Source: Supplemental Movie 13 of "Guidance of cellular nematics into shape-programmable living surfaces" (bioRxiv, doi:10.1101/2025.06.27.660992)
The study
The authors grow sheets of NIH-3T3 mouse fibroblasts on flat adhesive fibronectin micropatterns that set the direction in which the elongated cells align. The patterns also set the position of topological defects, points where this alignment is locally lost. They measure the forces in the sheets and compare experiments with simulations.

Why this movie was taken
It belongs to a set in which the distance between two defects in an elliptical sheet is varied; this is the short-distance case. Collagenase is used to digest the extracellular matrix that holds the sheet to the substrate. For this set the paper describes Blebbistatin treatment beforehand, to lower contractility and prevent tearing. Single-panel phase contrast, with no fluorescent marker; cell outlines and thick or rounded material can look bright. The printed clock runs from 0 to 20 min over 42 frames; whether 0 min is the moment of enzyme addition is not stated for this movie. Scale bar 250 µm.

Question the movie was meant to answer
What, if anything, happens to the outline, position and shape of a sheet with two closely spaced defects during collagenase treatment, and when?

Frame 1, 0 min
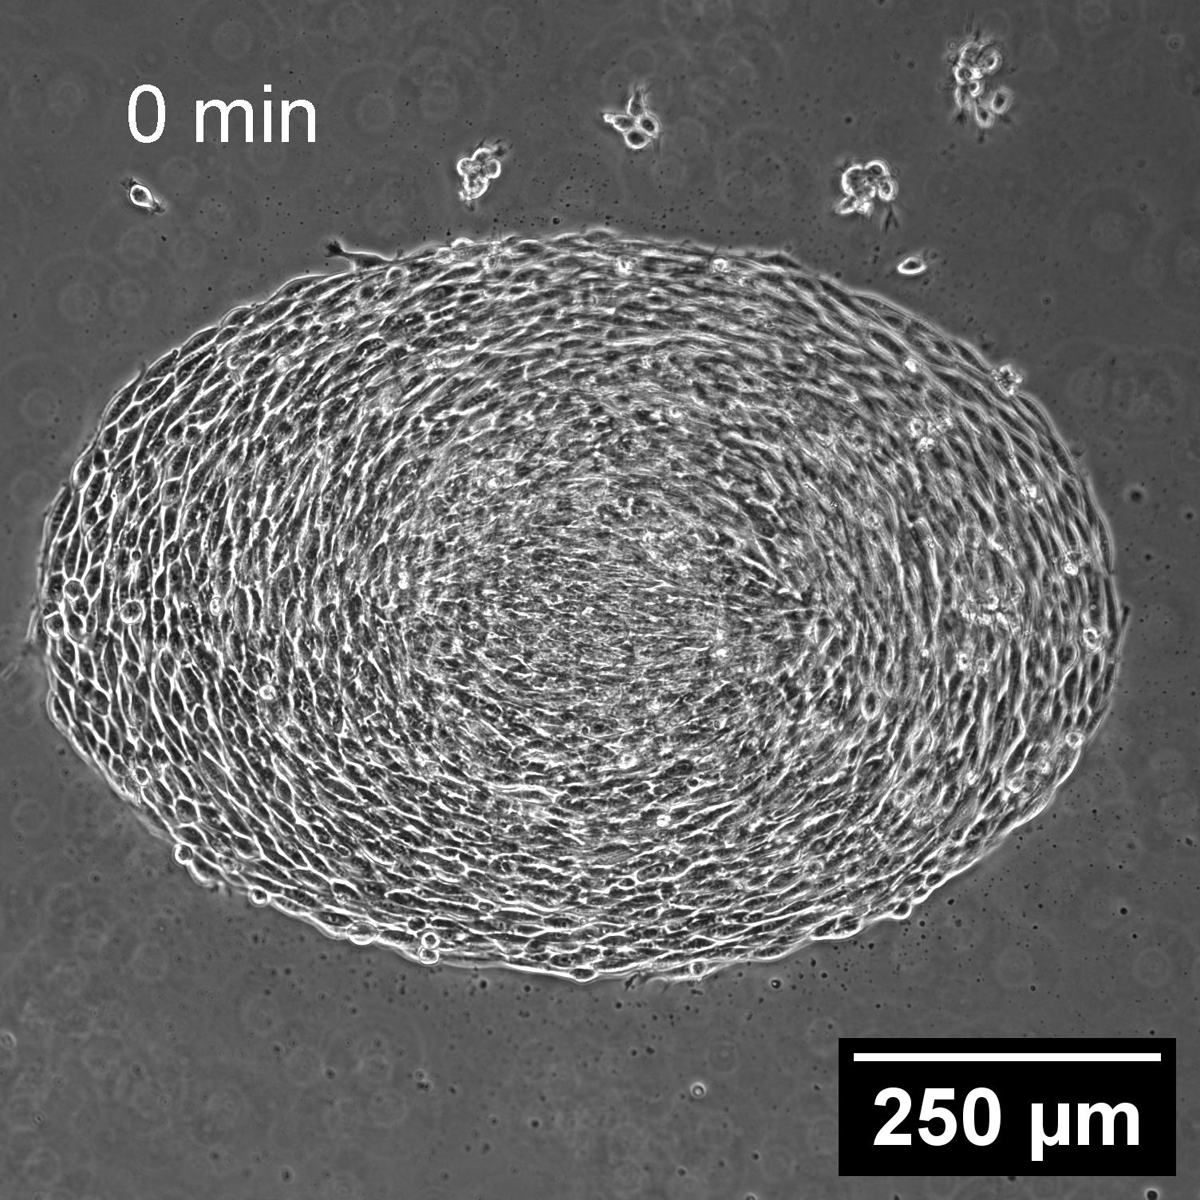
This is a confluent sheet of NIH-3T3 fibroblasts, spindle-shaped contractile cells that align with their neighbours like molecules in a nematic liquid crystal. Each cell pulls along its long axis through actomyosin, and adhesions to fibronectin and other matrix pass that pull to the substrate, so an attached sheet can hold tension without changing shape. Here the cells follow the elliptical margin in concentric rings, an arrangement that must break down somewhere inside. It does so at two places on the long axis, roughly 300 µm apart, where the rings bend sharply around a core of cells lying along that axis; these are probably the two +1/2 defects. Contractile stress should be unevenly distributed around them. Collagenase will cut the matrix anchorage and test whether that stored stress reshapes the sheet, with Blebbistatin, if used as described, leaving only part of the myosin pull.

At 0 min the sheet still looks anchored: it fills a smooth ellipse about 880 by 600 µm, with elongated, spread cells right up to the edge and no tear or retracted margin. Finer, denser texture at the centre suggests crowding or layering. A few rounded cells dot the rim, and small clusters sit outside it, but neither shows that detachment has begun.

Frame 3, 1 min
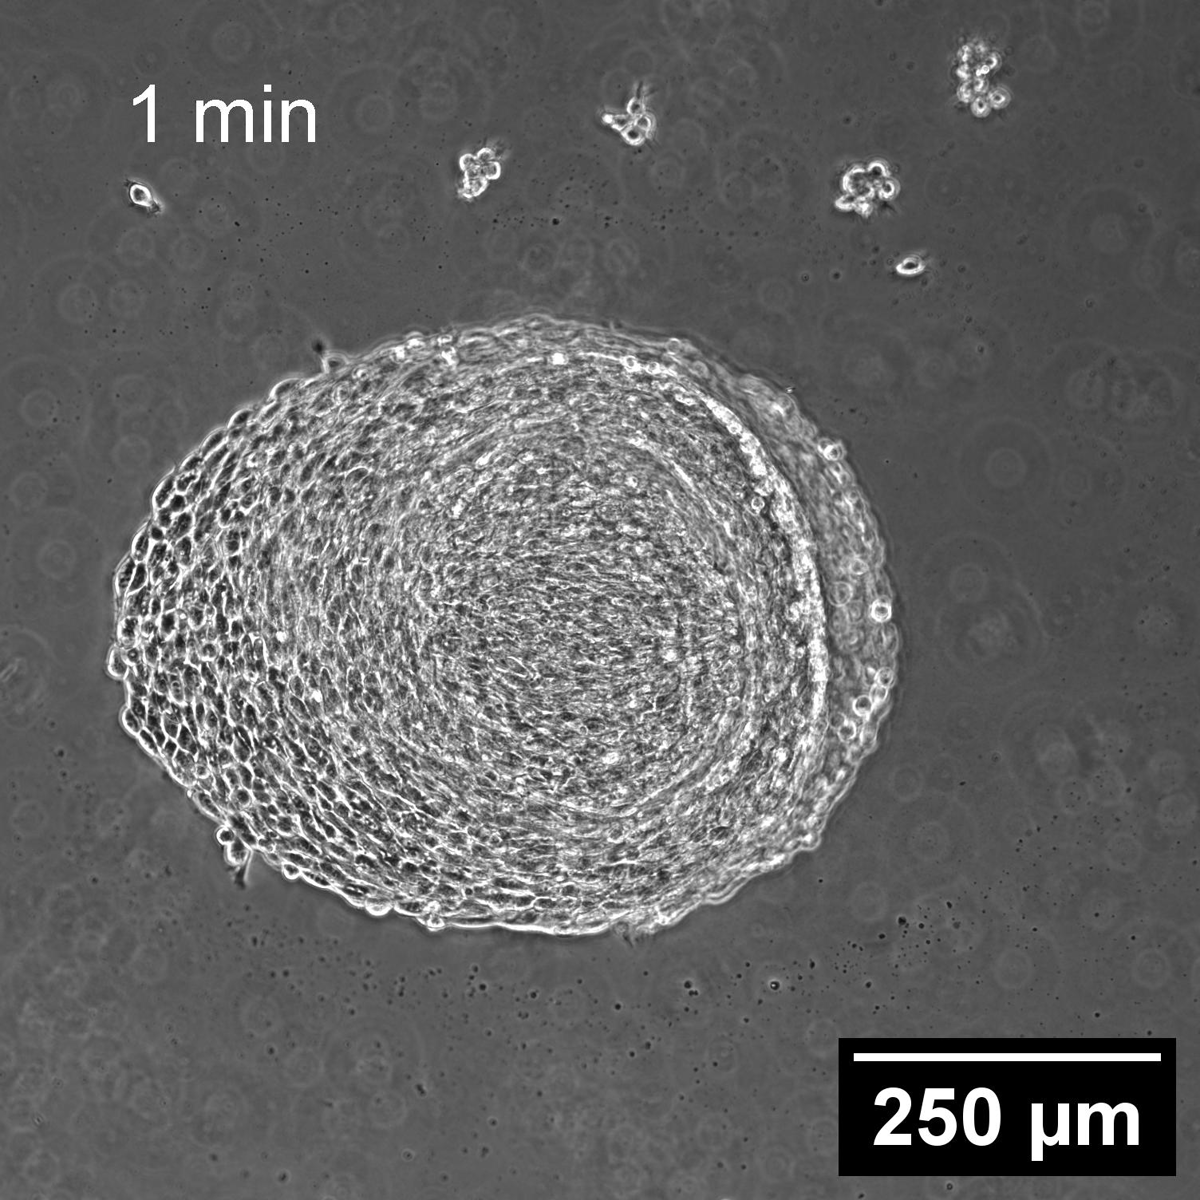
The sheet has lost much of its anchorage and is pulling itself inward, so tension once balanced by the substrate now shortens the tissue. Within about a minute it shrinks from 880 by 600 µm to roughly 640 by 500 µm, a loss of about 40% of its projected area, and retraction speeds up over the interval. The cell clusters outside stay put, so this is real movement of the sheet.

Release is uneven: one end of the long axis retracts about three times as far as the other, probably because its anchorage failed first. At that end a thick, crescent-shaped ridge forms inside a blurred rim, suggesting that the margin is folding or lifting out of plane. At the slower end, cells shorten into rounder polygons but stay connected. Greater shortening along the long axis makes the sheet rounder. The concentric alignment survives without an obvious tear, so cell–cell cohesion holds. Residual myosin pull and elastic recoil could both contribute.

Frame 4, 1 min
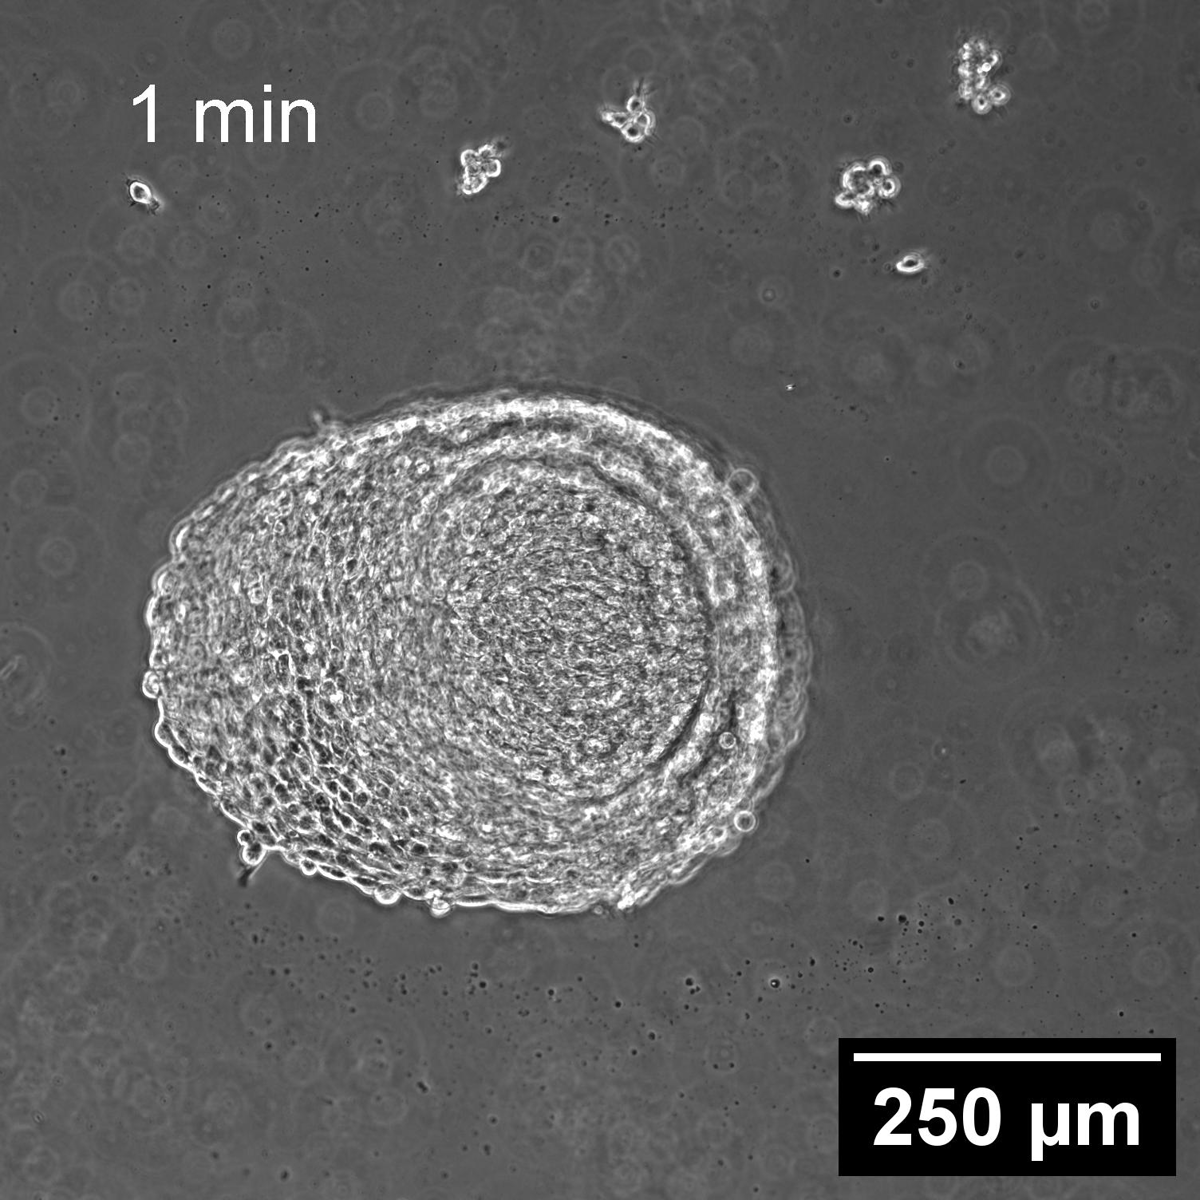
The sheet keeps contracting and is now buckling as well as shrinking. It shortens to roughly 540 by 430 µm, losing about another quarter of its area, so less than half the starting area remains. Both axes shorten in similar proportion, so the rounding seen earlier has paused.

Release remains lopsided: the margin at the early-releasing end and along the adjoining upper flank moves in by about 60–70 µm, against 10–25 µm at the opposite end and lower flank. A patch of cells there still shows open, sharply focused polygons, and a pointed tail persists at its edge, so residual anchorage probably slows that side.

At the freer end, the single crescent has become nested ridges and grooves around a compact central disc, with a narrower blurred rim outside. These folds follow the cell rings, as expected if inward shortening compresses the sheet faster than cells can rearrange. Curling of the margin could contribute; phase contrast cannot give height. No tear appears, so tissue cohesion still outlasts anchorage.

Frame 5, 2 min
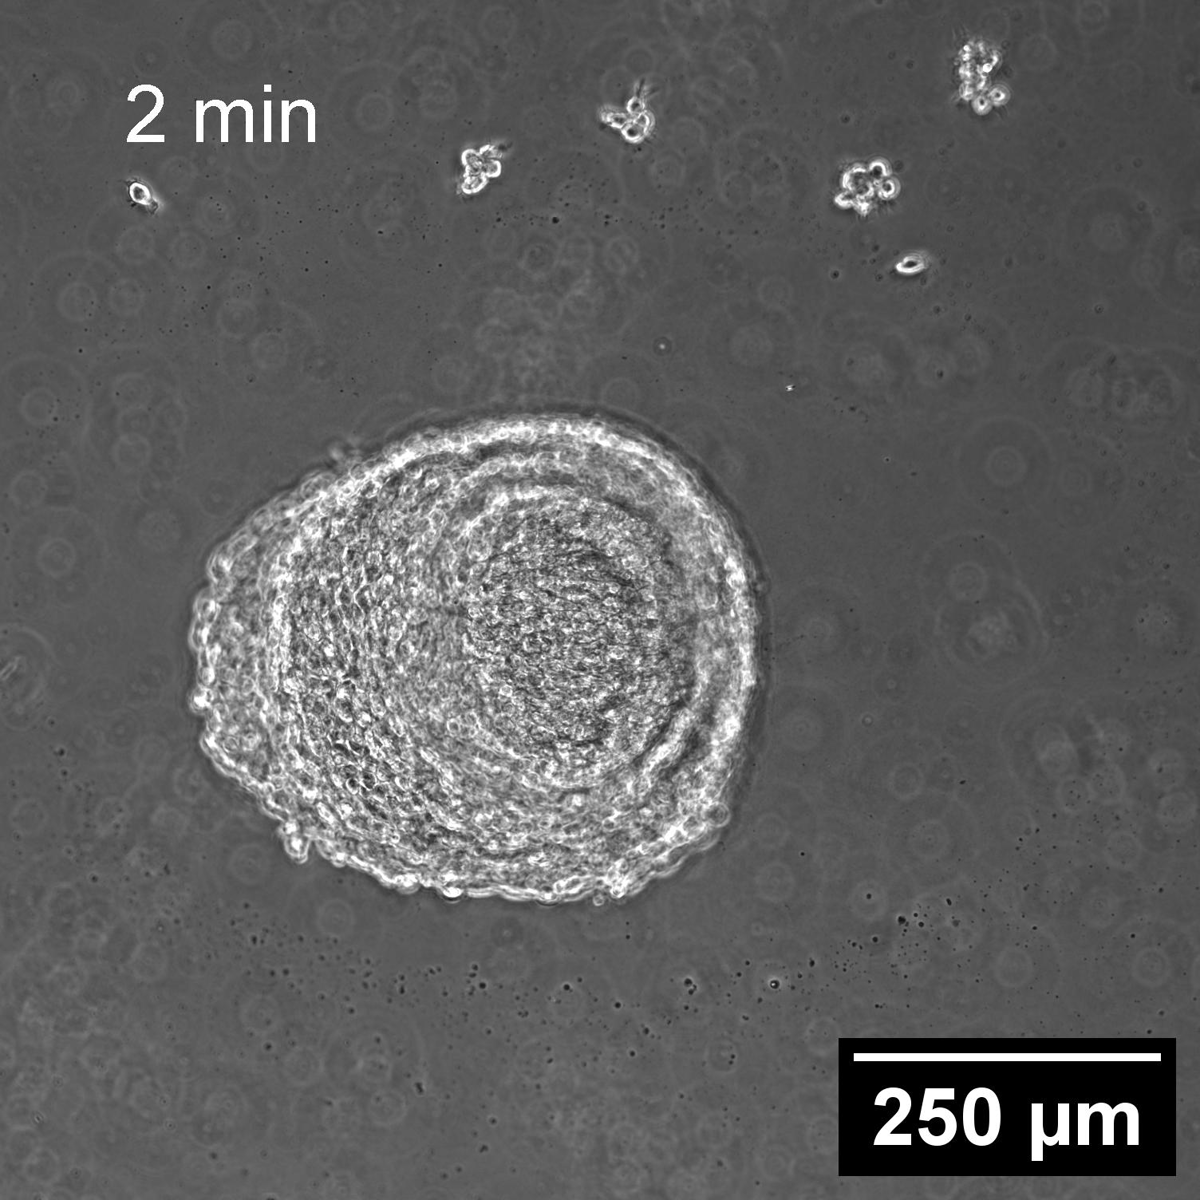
The last firmly held side of the sheet is now letting go, so contraction is becoming more even from end to end. Both tips of the long axis move in by about 35–40 µm. At the late end, the pointed tail has shrunk to a stub and the open polygons have become smaller and more crowded, which fits the earlier idea that residual anchorage was holding this side. The lower flank still lags, moving only about 10 µm.

The late end now repeats what the early end did: an arc-shaped ridge appears inside a softer rim, so folding or lifting seems to follow local release. At the early end, the blurred rim has almost vanished and the bright ridge lies at the margin, probably because the edge has curled over or under.

The sheet measures roughly 465 by 400 µm, about one-fifth less area and rounder again. The central disc tightens within its ridges, and no tear appears, so the tissue still shortens as one cohesive body.

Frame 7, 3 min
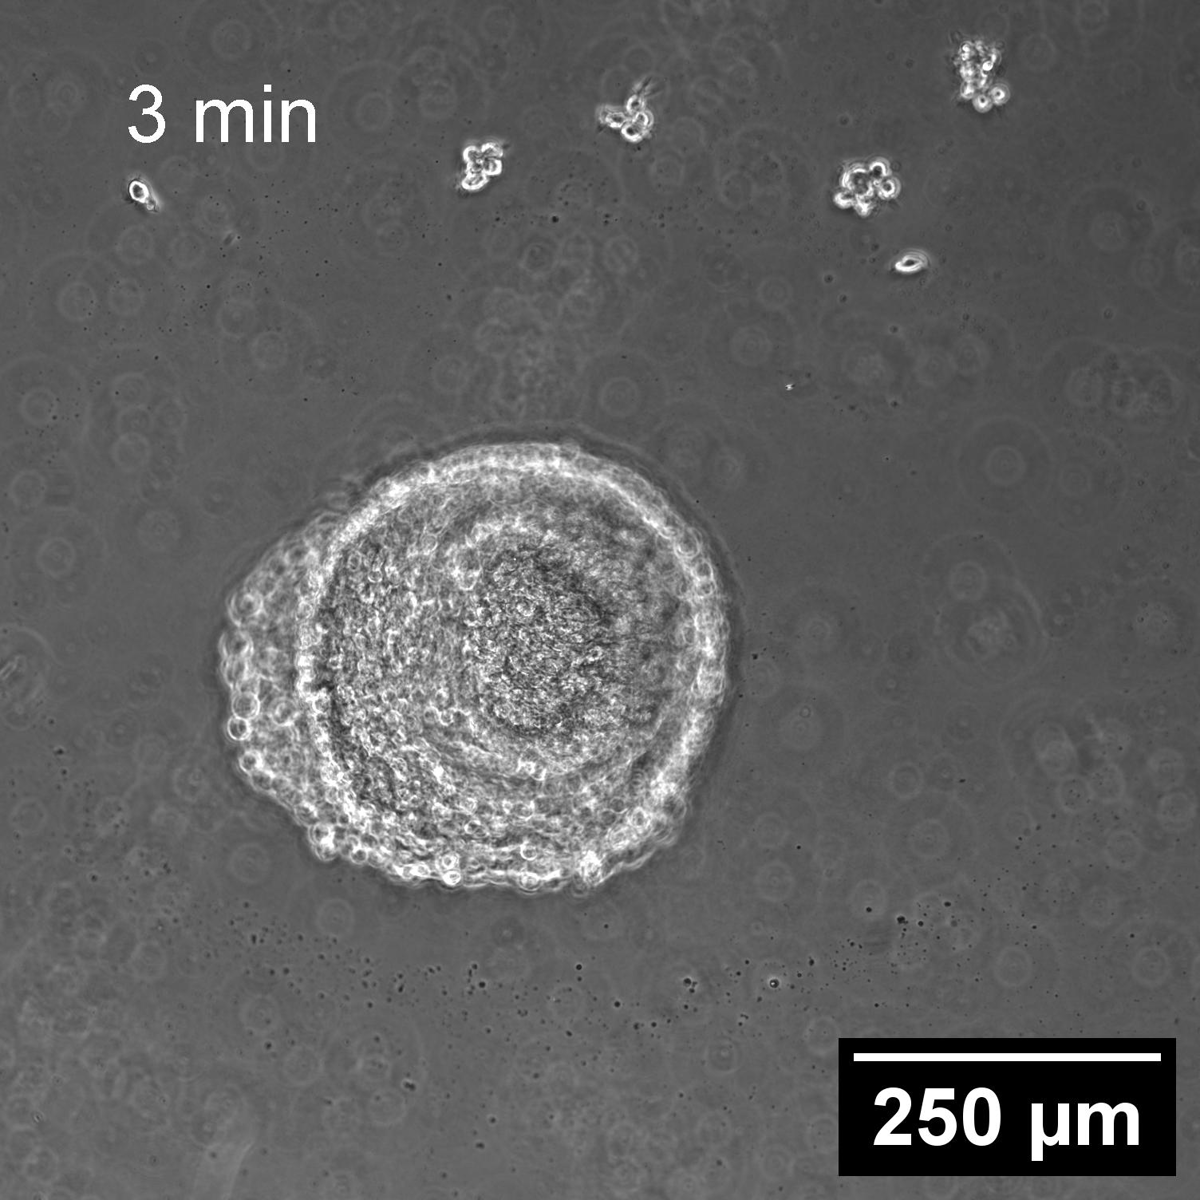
The released margins are now joining into one closed ring, so the sheet is changing from a patchily buckled layer into a more coherent, probably three-dimensional body. The arc-shaped ridge at the late end has thickened and linked up with the bright rim of the early end, enclosing a nearly circular region about 340 µm across. The late end's outer flap remains outside it, about 70 µm wide, and travels inward with the ridge; its edge cells round up into separate beads, as expected when spread cells lose their adhesions.

Contraction is slowing: both tips and the upper flank move in by about 25 µm, while the lower flank again moves only about 10 µm, so some anchorage may persist there. The sheet measures about 415 by 365 µm, nearly a fifth less area.

The central disc shrinks, and the sharp grooves on its early-end side give way to a smoother, softer band. Folds may be merging there, or the tissue may be sloping out of focus, as in a shallow dome or cup; phase contrast cannot distinguish these.

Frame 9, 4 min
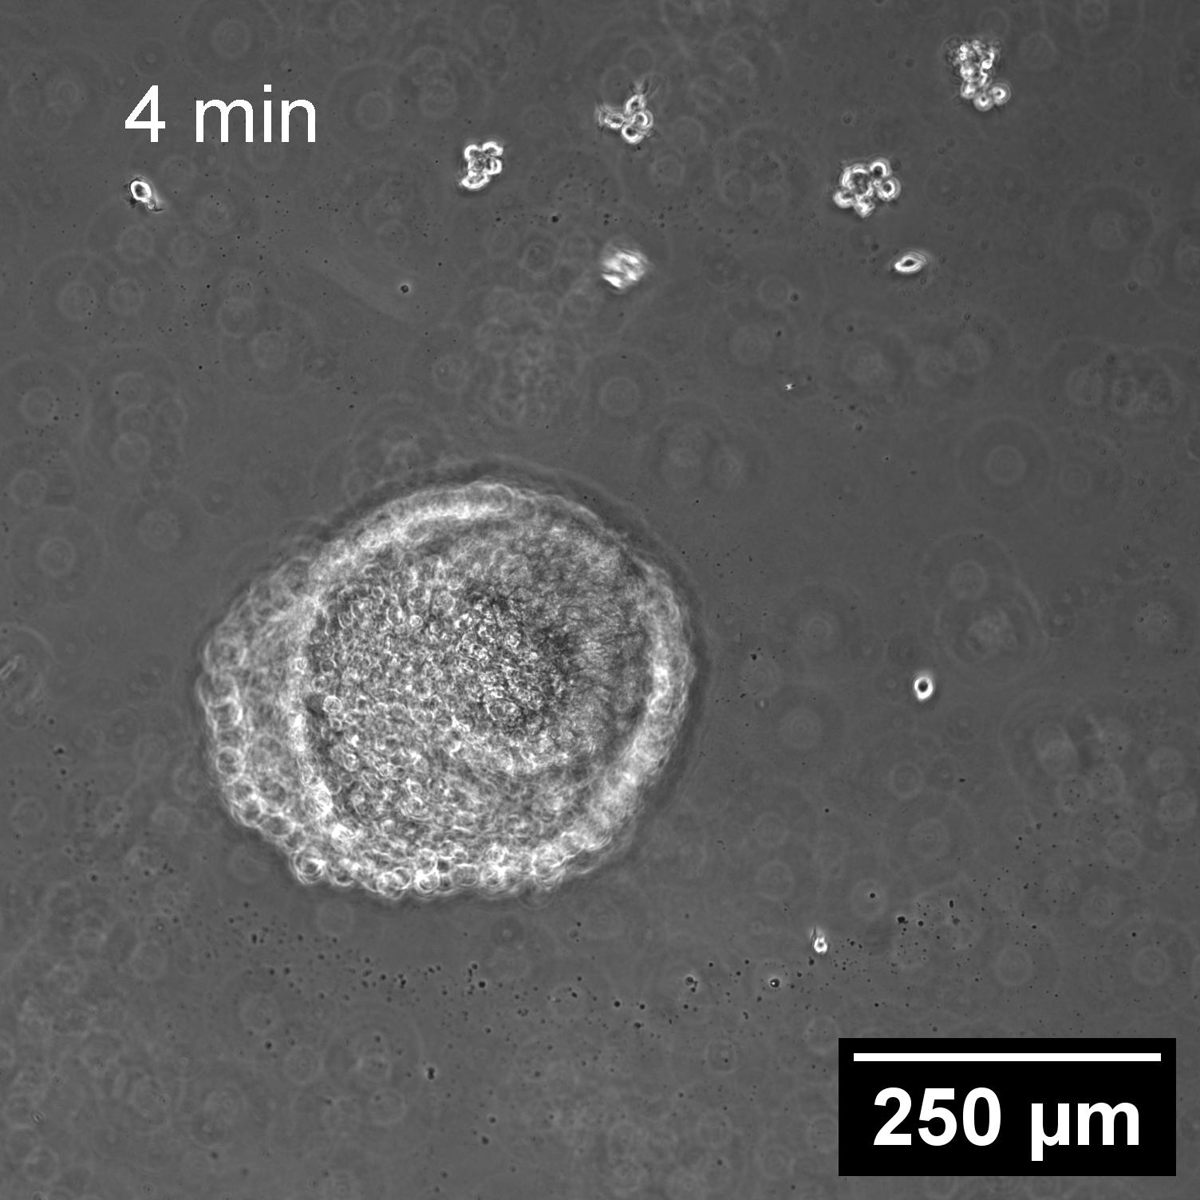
The sheet is now shifting toward its late end while it keeps contracting, which suggests that little anchorage still fixes it in place. The early-releasing end moves in by about 25–30 µm and the upper flank by 30–35 µm, but the late end moves outward by nearly 20 µm and the lower flank by a few micrometres. Cells in the middle of the sheet travel nearly 20 µm the same way, so part of this is translation and residual attachment at the late end has probably yielded. The late end's ridge lags, however, moving only 5–10 µm, so the flap outside it widens from about 70 to 80 µm: that wall also seems to be tilting or spreading outward. The attached outside clusters stay put, but loose cells also drift by, so medium flow may be pushing the sheet as well as uneven contraction pulling it.

Contraction slows further: the sheet measures about 405 by 340 µm, roughly a tenth less area, and rounding has reversed slightly. Interior cells become more bead-like, consistent with lost adhesion, and the central disc's border fades. Fine radial streaks show on its early-end side, perhaps wrinkles or aligned cells. The body still holds together.

